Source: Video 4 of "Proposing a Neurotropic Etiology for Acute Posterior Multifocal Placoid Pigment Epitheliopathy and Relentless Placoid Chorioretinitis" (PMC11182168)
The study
The authors compare retinal imaging from patients with two inflammatory eye diseases (acute posterior multifocal placoid pigment epitheliopathy and relentless placoid chorioretinitis) with an animal model in which a virus reaches the retina along nerves. They ask whether the diseases could have a similar origin.

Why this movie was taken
It is used to illustrate mitochondria in neurons with and without infection by an alpha-herpesvirus. It is a greyscale movie with one image field on a black background and a printed heading. The first usable frame is headed "Mitochondria in Uninfected Neurons" and the last "Mitochondria in Pseudorabies Virus Infected Neurons", so the conditions appear one after the other, in different fields. The headings indicate that the bright signal is mitochondria; the label used is not stated. Neuron species, time after infection, frame interval, playback speed and scale are not given, and no clock or scale bar is visible in the two frames seen.

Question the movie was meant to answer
How do mitochondria move in uninfected neurons and in neurons infected with pseudorabies virus, and is there any difference?

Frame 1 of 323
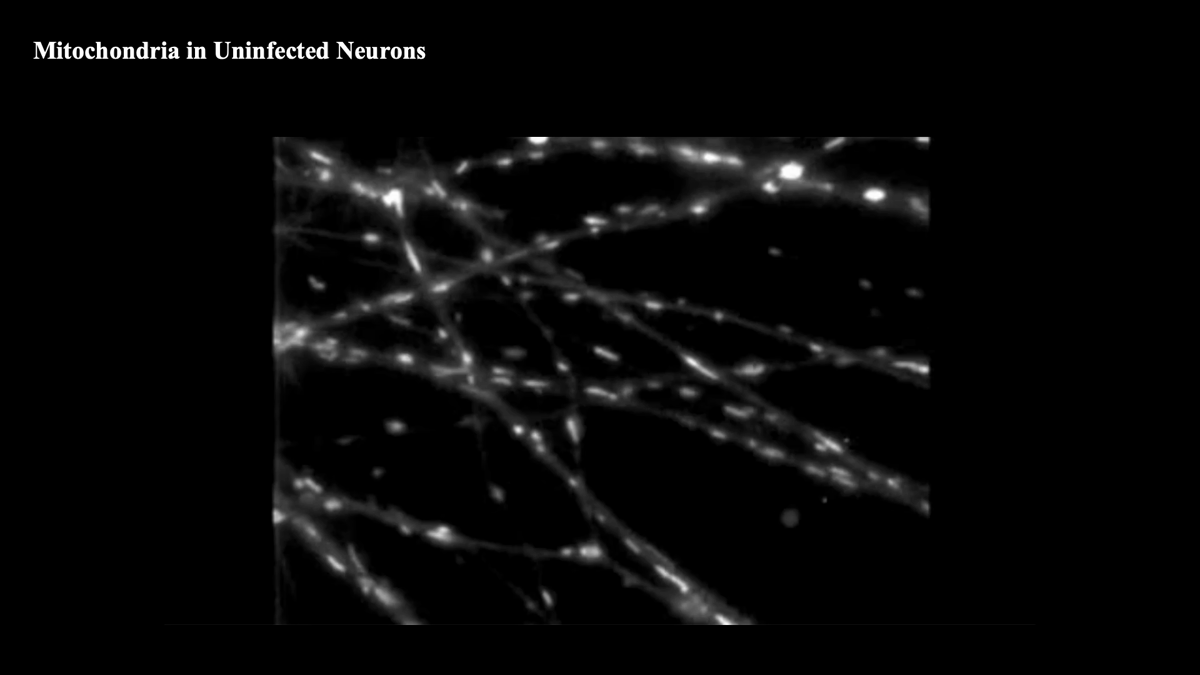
The system is a network of living, uninfected neurites, probably axons, which cross and run together in bundles, with mitochondria spaced along them. Mitochondria supply ATP and buffer calcium far from the cell body, so neurons must deliver and position them. In other neurons, kinesin-1 carries them outward along microtubules and dynein carries them back, both through Miro and TRAK adaptors on the outer membrane, while anchors such as syntaphilin hold others in place. Raised calcium, sensed by Miro, halts them where activity is high.

At this moment the mitochondria are mostly separate short rods and ovals lying lengthwise in the neurites, with gaps between them, as expected of organelles held along microtubule tracks. The thicker bundles carry more of them, and a few very bright bodies probably are overlapping mitochondria or crowded swellings. Mitochondria that seem to lie alone are probably inside neurites too faint to see. There is no sign of general fragmentation, but one frame cannot tell moving from docked organelles.

The experiment asks whether pseudorabies virus changes this traffic. In other work, alpha-herpesvirus infection raised neuronal firing and calcium and reduced mitochondrial motility through Miro, so the uninfected movement seen next is the baseline.

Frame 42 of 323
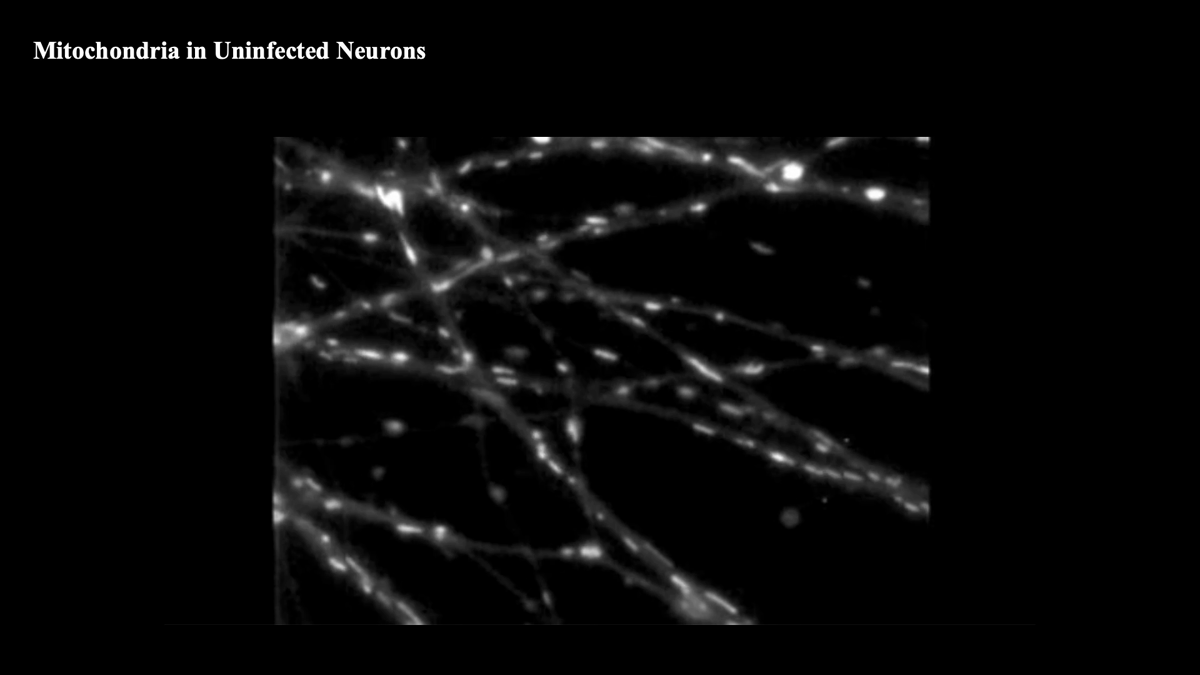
Uninfected neurons are already running long, directed mitochondrial transport alongside a docked population. Just beyond the central crossing, rods set off one after another and run rightward along the lower right bundle, while the neurites hold still, so the organelles are moving, not the cells. In the bundle that ascends from the left-hand junction one rod runs down toward that junction as another creeps the same way from farther up, and in the descending bundle a rod climbs toward the crossing. Traffic therefore runs both ways, probably on separate axons or microtubules.

Transport can also pause and restart. In the upper left bundle a rod keeps nearly still for about half the interval, then slides steadily to the bright junction and merges with it. Among the apparently isolated mitochondria, one runs in from the right, overlaps a docked neighbour, leaves it again and stops beside the next. That pair draws apart and then overlaps as one longer body. Their shared path supports an unseen neurite, and the first encounter was contact without lasting fusion.

Other mitochondria barely shift, including those in the spindle-shaped swelling on a thin neurite and the brightest bodies, consistent with anchoring.

Without visible cell bodies or a time scale, neither anterograde or retrograde direction nor speed can be assigned.

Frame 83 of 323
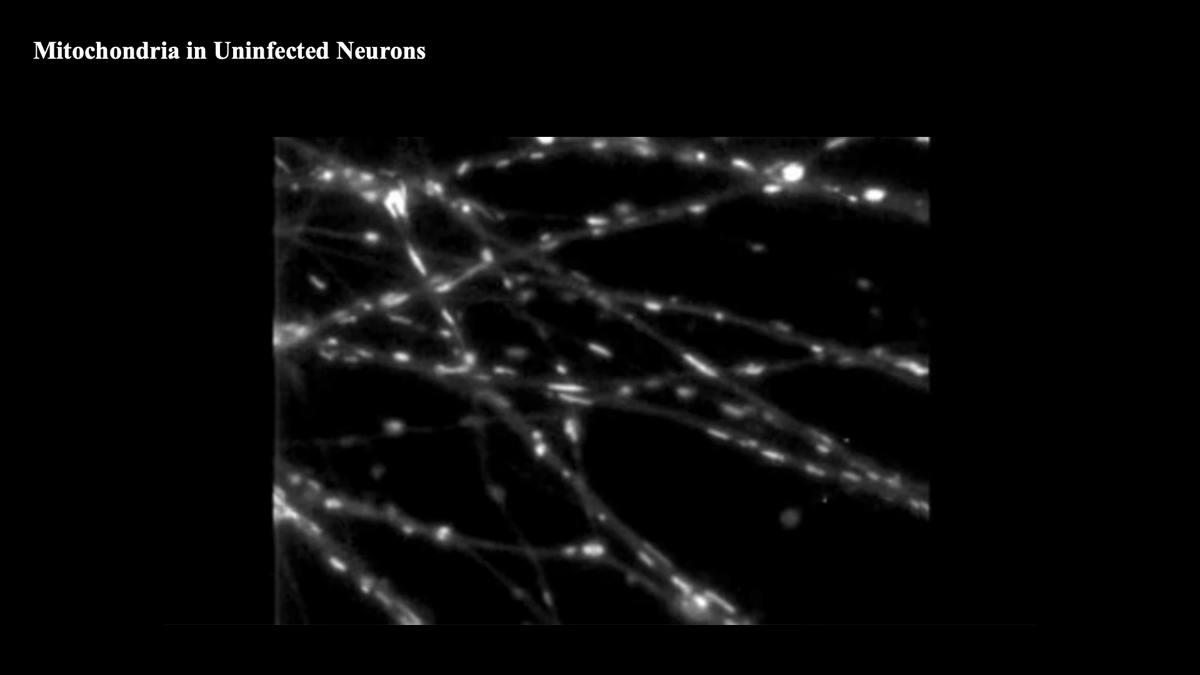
Individual mitochondria make long runs past docked neighbours, so transport is set organelle by organelle rather than by the whole neurite. Of two rods lying side by side just beyond the central crossing, one travels steadily rightward along its neurite while the other holds its place throughout. The mover probably has engaged motors and its partner an anchor, although they may sit in different axons of the same bundle.

Later, a long mitochondrion slides out of the left-hand neurite, mitochondria crowd at the crossing, and a closely spaced pair leaves rightward, moving on in every later view. By the end the pair meets a rod coming the other way, which has run leftward up the lower right bundle. In the descending bundle a rod pauses beside two docked mitochondria, then climbs through the central crossing and continues above it, toward the bright junction. Crossings therefore do not stop all traffic. Runs go both ways even within one bundle, but without axon polarity they cannot be split into kinesin and dynein runs.

The mitochondria in the spindle-shaped swelling barely shift. This mix of sustained runs and stable docking is the uninfected baseline.

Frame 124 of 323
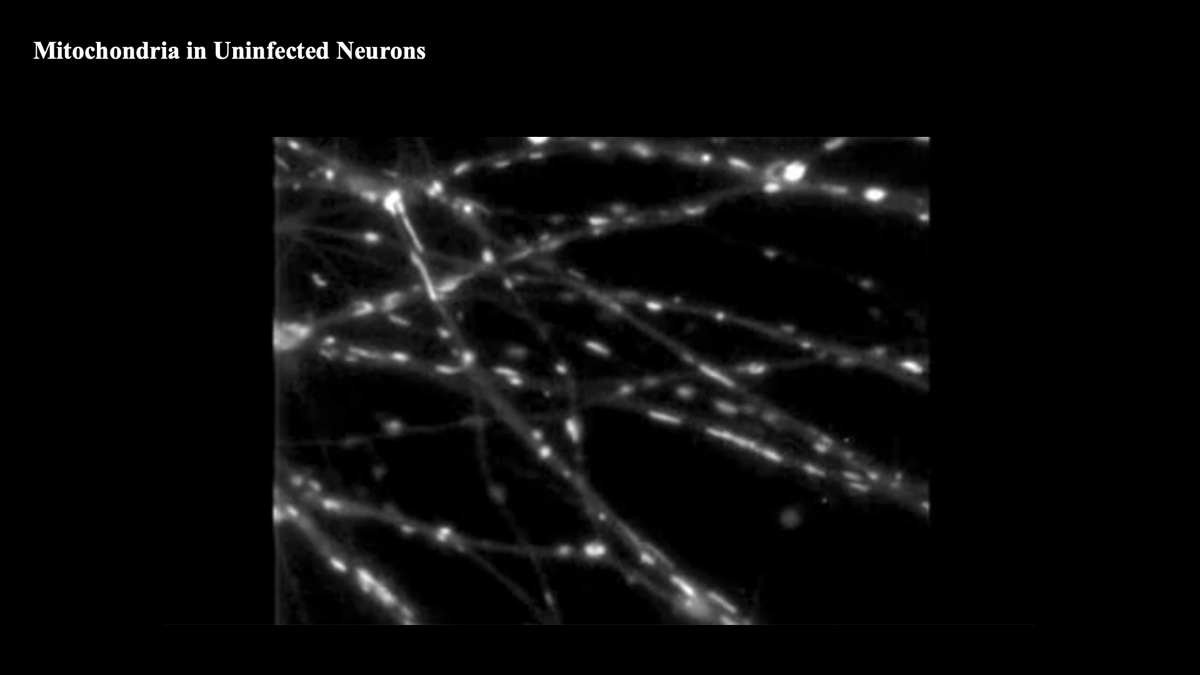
Uninfected neurons are moving mitochondria in convoys as well as singly, and some runs now end in stops. The closely spaced pair keeps going right along the lower right bundle; its members halt near rods already there and then restart, while another rod comes the opposite way past them. The rod docked just beyond the central crossing never leaves, although a leftward runner reaches it and passes on into the crossing. Close contact with moving neighbours therefore does not dislodge it, which fits a firm anchor.

In the descending neurite, traffic converges from both ends. A long thin rod slides down out of the bright junction and stops end-on against a rod that was already there, while the rod climbing from below passes the ascending bundle and meets that rod from the other side. The three then hardly move for the rest of the interval. They could share a track and block each other, or answer a local stop signal; end-to-end contact or fusion cannot be separated.

A bright elongated cluster slides in from the left edge along the lowest bundle, past a rod that stays put. In the upper left bundle a mitochondrion drifts back toward the edge. Mitochondria in the thin-neurite swellings still stay put, which argues against whole-field drift.

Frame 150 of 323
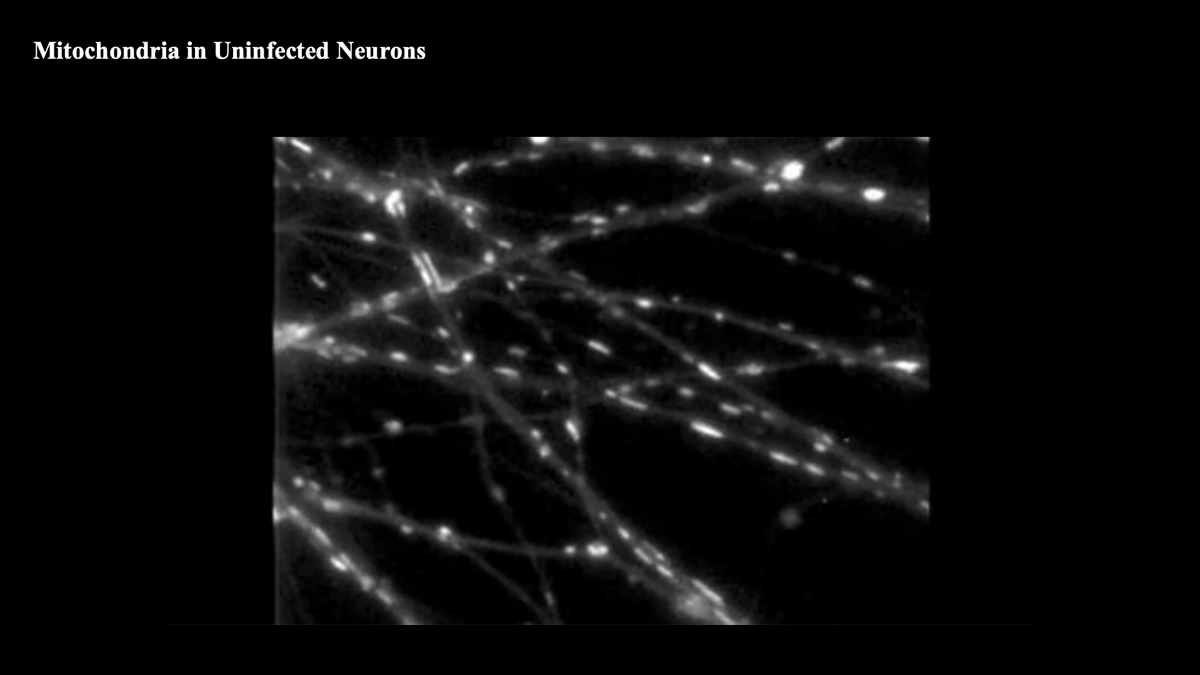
Uninfected neurons now show that mitochondria held up in one place can be released and resume travel. The rods lined up between the bright junction and the central crossing hold position through the first half of the interval. The upper one, which had come down from the junction, then slides on downward and settles beside its lower neighbour. They therefore had not fused into one stable mitochondrion, and since they can lie abreast, a single shared track with one obstacle now looks less likely. Because the run continues in its earlier direction, it probably reflects re-engaged motors or a loosened anchor rather than a change of motor.

In the lower right bundle, two rods overlap and then separate, apparently passing in opposite directions, so separate microtubules or axons can carry two-way traffic without jams. Meanwhile a short mitochondrion lying against the docked rod beyond the crossing leaves it, runs rightward and slows progressively, perhaps from weaker motor engagement or increasing anchoring; the docked rod again stays.

The spindle-shaped swelling still keeps its mitochondrion, so docking persists beside this traffic.

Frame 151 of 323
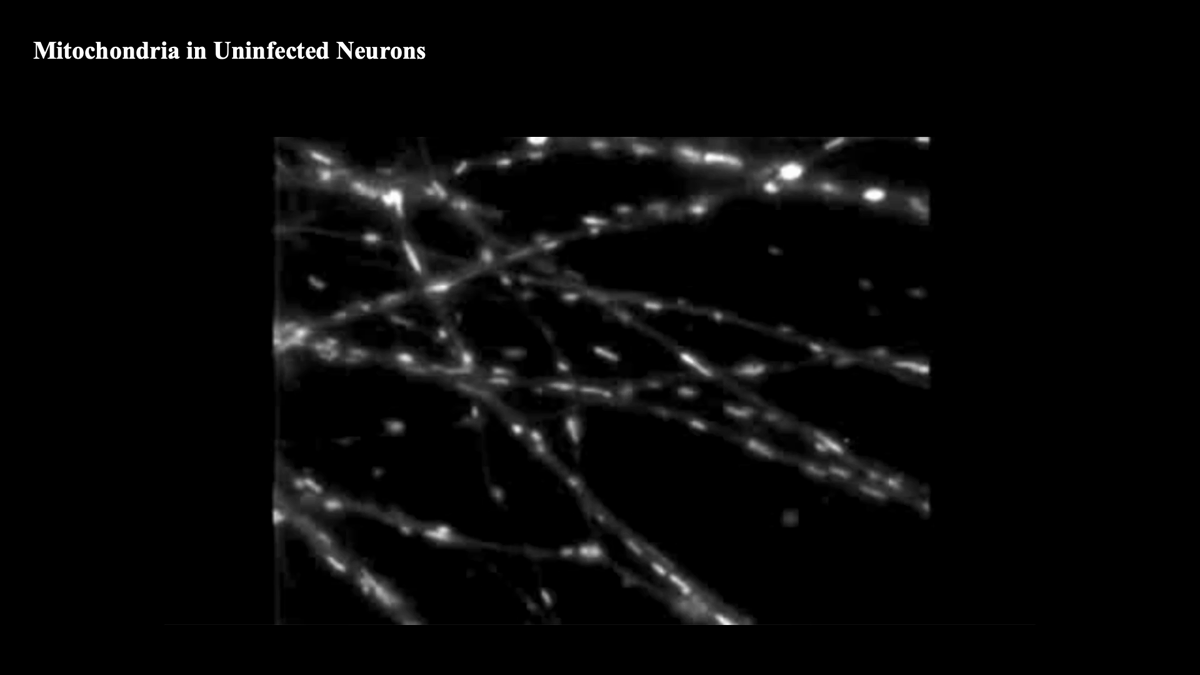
This one-frame change is a cut in the footage, almost certainly a restart of the uninfected sequence, rather than a burst of transport. Mitochondria in many neurites take new positions at once, with no intermediate steps, and the arrangement is closer to the opening image than to any later moment. The two abreast rods above the central crossing are replaced by a single rod nearer the bright junction, and a second rod again lies beside the docked one just beyond the crossing. No reversal or convoy should be inferred from this step.

The comparison still separates two populations. Across the jump, the neurite network, the docked rod beyond the crossing, the mitochondrion in the spindle-shaped swelling and the brightest bodies in the upper bundle keep nearly the same places, consistent with long-lasting docking. Rods along the central and lower right bundles are rearranged, consistent with a mobile pool that redistributes while the axons stay put. The neurons are still uninfected, so this remains the baseline.

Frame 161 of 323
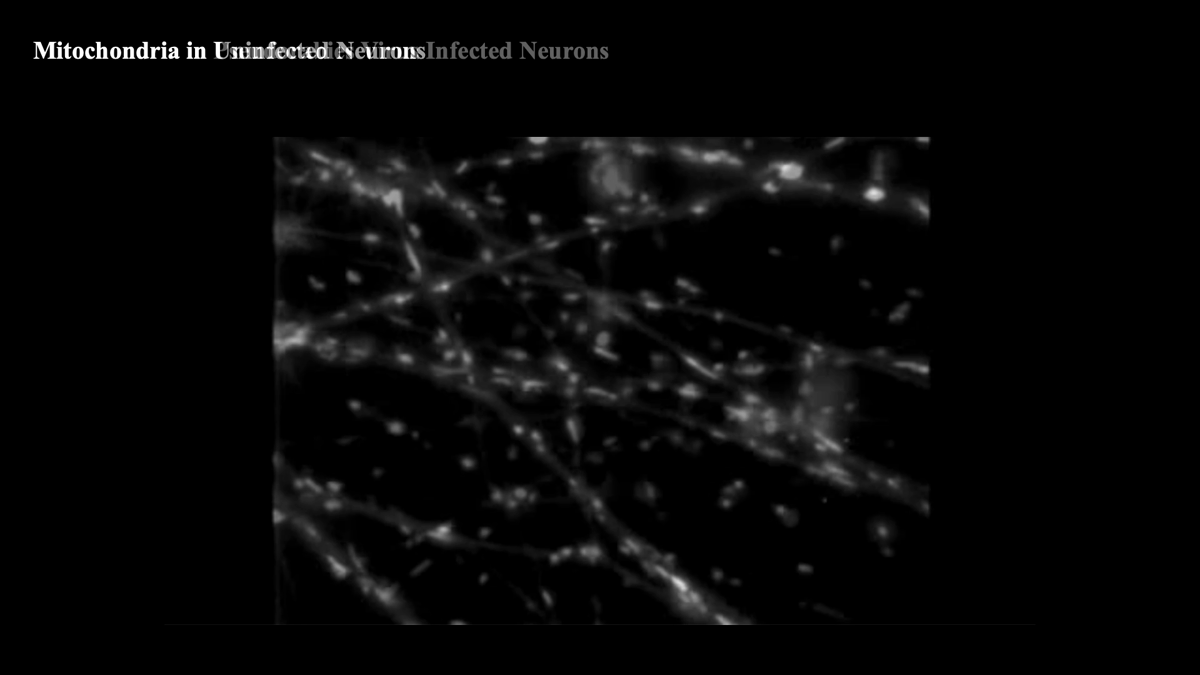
The neurons have not suddenly gained or fragmented mitochondria. The film is dissolving from the uninfected culture into the pseudorabies-infected one, so two different sets of neurons overlap. The extra mitochondria brighten in place all over the field, including between neurites that were almost empty, while the uninfected bundles dim together. Neither transport nor fission would do that. The uninfected mitochondria keep their places only because the layer is a still: it repeats the opening image and is held during the fade. This stretch therefore says nothing about movement, and the stillness of even the runners beyond the crossing is not arrest.

The infected neurons first appear to hold many short, oval or rounded mitochondria, some in clusters, plus a few broad hazy bodies that could be out-of-focus cell bodies or swollen neurites. In other work, alpha-herpesvirus infection raised neuronal calcium and altered mitochondrial dynamics through Miro (PMC3640521). Rounding would fit, but the blend and a different field prevent that conclusion. Motility can be judged only once the infected culture stands alone and the recording is running.

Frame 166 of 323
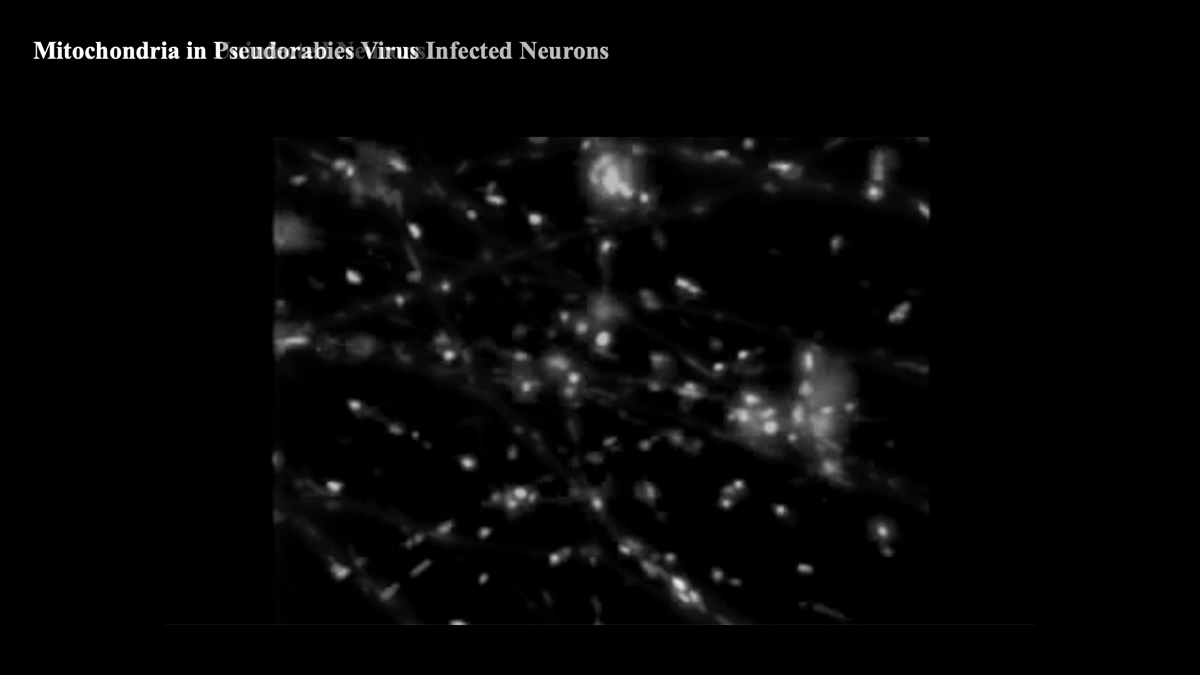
The infected neurons now dominate the blend, and their mitochondria look differently organised from the uninfected baseline: more are short, oval or rounded, and many gather in clumps instead of lying spaced along bundles. The fading bundles belong to the uninfected culture, so their dimming is not axon loss or mitochondrial depolarisation. The broad hazy bodies brighten with the infected mitochondria, which places them in the infected culture. Those at the right and top enclose or adjoin bright mitochondria, so they are probably cell bodies or swollen neurites partly out of focus.

Rounding and clumping would fit calcium-driven arrest with fission or swelling, but a different region, culture density or focus could give the same picture. A short row of mitochondria in the lower left suggests a faint neurite still aligns some of them. The infected mitochondria brighten without any displacement, but both layers are stills during this fade, so their stillness here carries no information about motility.

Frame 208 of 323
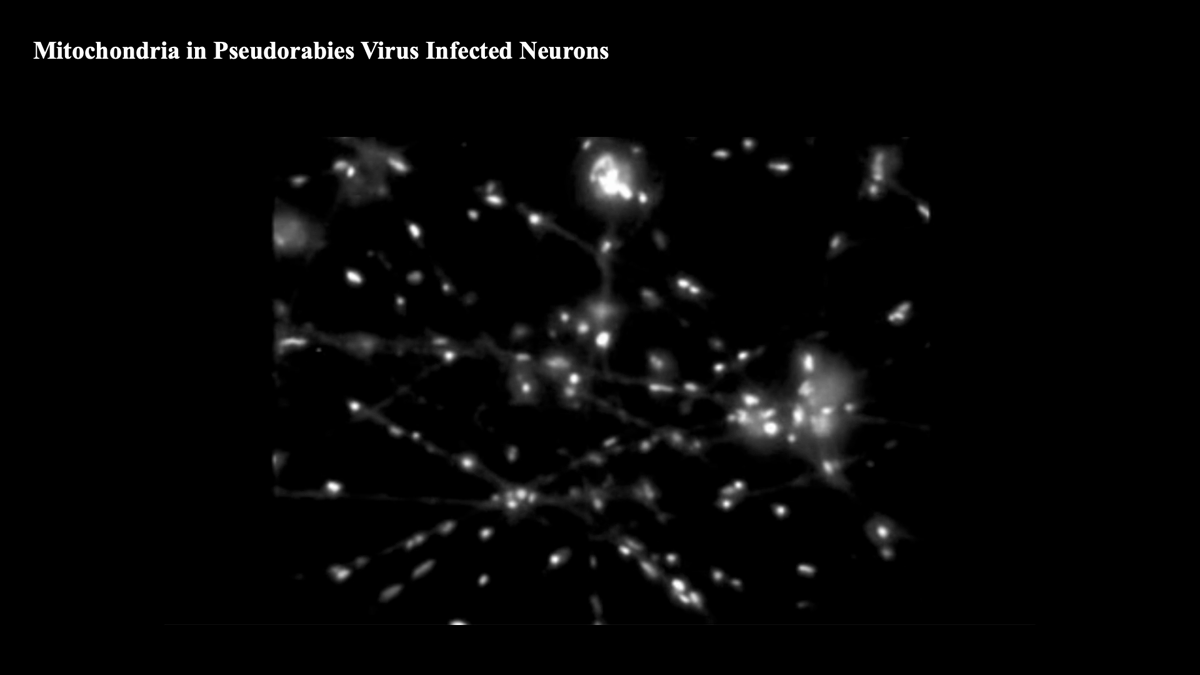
The infected neurons are holding almost all their mitochondria in place. With the uninfected culture gone, single ovals, aligned rows and clumps keep their positions, and no organelle makes a sustained run, whereas the uninfected baseline showed runs and regrouping over a similar number of frames. The fade and the moment after it are a still, but from about frame 176 the recording runs: the bright mass in the upper rounded body slowly changes outline while its neighbours stay put. This supports reduced motility, although the two recordings may not share a time scale.

In other work, firing rates rose sharply in pseudorabies-infected sympathetic neurons, calcium rose, and recruitment of kinesin-1 to mitochondria through Miro was disrupted (PMC3640521). That is a probable cause here, but energy failure or microtubule damage would look similar.

Thin neurites become visible as compression clears, not by growth. They correct the earlier contrast with bundles: many infected mitochondria are strung along neurites, and one clump sits where several converge.

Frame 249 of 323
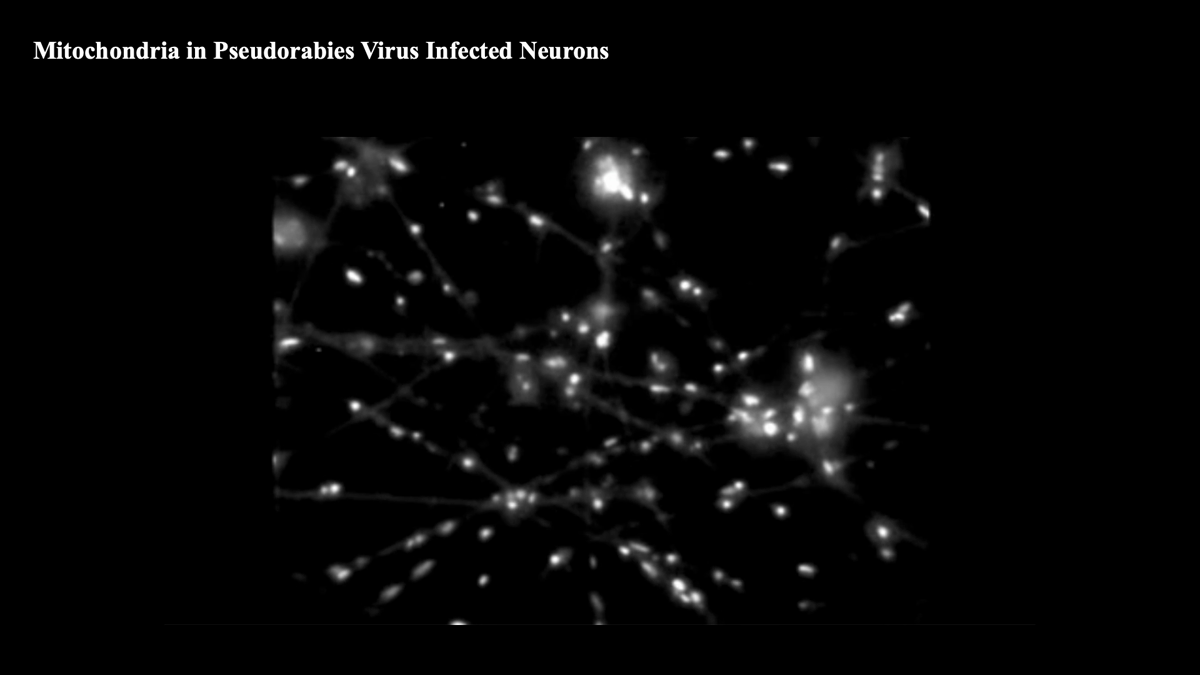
The infected neurons keep their mitochondria stalled over another stretch: the aligned rows, the clump where neurites converge and the isolated ovals all hold position, with none of the long runs seen in uninfected axons. Shape does change. An elongated mitochondrion below the star-shaped body at upper left becomes round, the two touching lobes of the body below the upper rounded body draw apart into two round spots, one mitochondrion on the lower left neurite resolves late into a close pair, and the bright mass in the upper rounded body rearranges. The organelles therefore can still change shape or jostle while long-range transport is nearly absent.

Rounding and pairing would fit raised calcium, which can both release kinesin through Miro and promote Drp1-driven fission, but rotation, focus or two overlapping mitochondria separating would look similar.

Thin neurites show more clearly, probably through image refinement rather than outgrowth. One from the star-shaped body carries mitochondria that had seemed isolated, so their stillness is a failure to travel along an existing path, though the time scales remain unmatched.

